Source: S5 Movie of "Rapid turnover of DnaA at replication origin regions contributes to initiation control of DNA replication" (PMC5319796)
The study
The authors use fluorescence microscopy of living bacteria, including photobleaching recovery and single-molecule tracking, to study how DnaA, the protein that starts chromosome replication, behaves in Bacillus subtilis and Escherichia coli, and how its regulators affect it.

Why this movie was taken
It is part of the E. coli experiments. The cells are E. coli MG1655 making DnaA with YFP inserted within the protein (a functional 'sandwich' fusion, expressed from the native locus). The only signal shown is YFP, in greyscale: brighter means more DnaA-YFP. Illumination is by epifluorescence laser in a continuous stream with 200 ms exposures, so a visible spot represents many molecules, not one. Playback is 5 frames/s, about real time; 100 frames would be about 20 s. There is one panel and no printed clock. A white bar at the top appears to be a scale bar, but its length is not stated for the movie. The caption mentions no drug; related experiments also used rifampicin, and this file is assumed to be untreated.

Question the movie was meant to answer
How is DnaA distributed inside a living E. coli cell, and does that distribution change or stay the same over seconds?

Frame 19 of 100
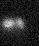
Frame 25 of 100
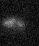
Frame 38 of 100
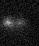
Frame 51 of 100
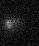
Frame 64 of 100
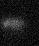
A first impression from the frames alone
DnaA swings between cell halves in 0.2-0.4 s, at times with total signal nearly conserved. Seen: the lead changes sides repeatedly, for example toward the first half at 18-19 and 37-38, toward the partner at 40-43, back by 46, and to the partner by 90. At 18-19 and 87-89 one half loses about what the other gains while the total barely changes. Uniform bleaching cannot do this, and synthesis or chromosome segregation is too slow. Inference: release from one DNA region and recapture in the other, perhaps between sister origin regions. The summary found no period above chance and scatter like that of about 40 independent molecules, so either random exchange or a weak cooperative alternation is possible. The size of the swing is striking for a protein with hundreds of copies or more, unless few remain fluorescent.

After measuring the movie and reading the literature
DnaA's side-to-side swings may be chance shuffling
In one bacterium a glowing DNA-replication starter protein repeatedly shifts between the two cell halves within a fraction of a second, as already published, but the shifts show no detectable beat and could be chance movement and flicker of the few molecules not yet bleached.

The swings are real in this one cell. The brighter half changes 31 times between frames 19 and 100. In 23 of 82 frame pairs more than a tenth of the signal shifts; the halves then always change in opposite directions, and in 8 of the 23 the total stays within 5%. At frames 18-19 one half gains 4118 counts while the other loses 4201. Camera noise is about 1% of the variance.

They are also the published result. The source presents this movie as DnaA oscillating between cell halves, plots apparently the same cell in Fig 9A with r=-0.79, and proposes a chaser. Only the cause remains to be asked, and the decisive controls (fixed cells, inert mobile YFP, many lightly bleached cells) are not available.

Chance exchange is my preferred reading, at about 60%. Memory of which half leads is nearly gone after 0.4 s and never turns negative; no period beats chance. A 1-2 s rhythm of amplitude 0.2 would have been found, but a weaker, slower one would escape. Simulated uncoupled, blinking units reproduce the swing size, memory, lead changes and number of near-conserved swaps. In S6 one tracked spot can dominate a bleached cell.

Several measurements go against this or weaken it. Swings grow as the signal fades, as chance predicts, but display clipping alone shrinks early swings to 0.109 against 0.073 seen, leaving only a 5-11% discrepancy before frame 19 by most measures; late frames alone do not discriminate. S6 follows square-root scaling in 4 of 7 windows and shows opposite changes in only 2 of 7. The matching simulation was the best of about 26 hand-set trials and needs molecules as fast as free mNeon (3.3 um2/s), where the source measured 0.34 for DnaA. Its few units sit badly with native DnaA numbers, so each might be several molecules. Spot brightness in S6 does not agree with fluctuation brightness.

The published correlation is partly made by dividing each area by the cell total: shuffled surrogates give -0.50 where this cell gives -0.75, with 5-pixel circles. Real exchange remains.

So the observation stands and is not new. Random exchange is sufficient in principle, not demonstrated. Release from one origin and recapture at its sister is untested, since no DNA is marked. Cooperative packets (15-17%) and a true oscillation (10%) are not excluded. PMC11765206 still cites the oscillation, so a proper test would be useful. These statements cover one cell, with one imperfect comparison.

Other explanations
(a) Multi-molecule packets moving as units; about 17%. For: fits to spots hold roughly 10-30% of signal, low apparent unit number, unclosed brightness calibration. Against: fits include diffuse light; independent single molecules give similar statistics. (b) Coordinated oscillation between origins with a chaser, as the source proposes; about 10%. For: change correlation -0.43; published r=-0.79 and -0.73 in 2 of 2 plotted DnaA cells. Against: no detectable period. Dividing by total contributes to r: with 5-pixel circles I get -0.75 and shuffled surrogates -0.50 (-0.64 to -0.36), with 3-pixel circles -0.55 against -0.14, so normalisation explains part only. Slow weak rhythm (amplitude below 0.2, 3 s or longer) cannot be excluded, and late frames alone do not rule out constant relative swing. (c) Flicker or axial movement without exchange; about 10%. For: S6 changes are often positively correlated; fast loss of memory. Against: -0.43 and 23 of 23 large shifts opposite in S5, though requiring a large L-R shift favours opposite signs. (d) Drift, camera noise or clipping makes the swings; about 3%. Against: split-pixel agreement, no clipping in frames 19-25, other split positions agree. Static TetR-YFP in Fig 9C, r=-0.02, is in B. subtilis and does not test mobile molecules.

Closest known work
PMC5319796 (opened, passages; the source, nearest): same movie, same swings, read as oscillation. What is left as new is only the re-test: no detectable period, clipping and normalisation effects, and that uncoupled units can give such swaps. PMC11765206 (opened, passages): cites the source for fast oscillations with a period of about 5 s, nature unknown; finds DnaA concentration homogeneous; does not re-test the oscillation in the passages read. PMC12371093 (opened, passages): E. coli DnaA tracking, bound time 16 ms, average D about 0.5-0.8 um2/s; supports fast turnover; no half-cell oscillation in passages read. PMC4476568 (opened, passages): EGFP number fluctuations in single E. coli cells and bias from photodepletion; same principle, different protein and method. PMC6811640 (abstract only): molecule counting from bleaching fluctuations. PMC4571581 (abstract only): eYFP fast intrinsic blinking.

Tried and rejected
Period search with planted controls: none found, blind to weak slow rhythms. Constant-swing exclusion from variance scaling: withdrawn after the clipping test. S6 as a clean repeat: withdrawn, since 2 of 7 windows show opposite changes and 3 of 7 depart from square-root scaling. Single-spot brightness from S6: did not close. Diffusion without blinking, and source-like D: too slow. Long dark times: lose the anticorrelation. Literature searches for a test or refutation of the oscillation found none.

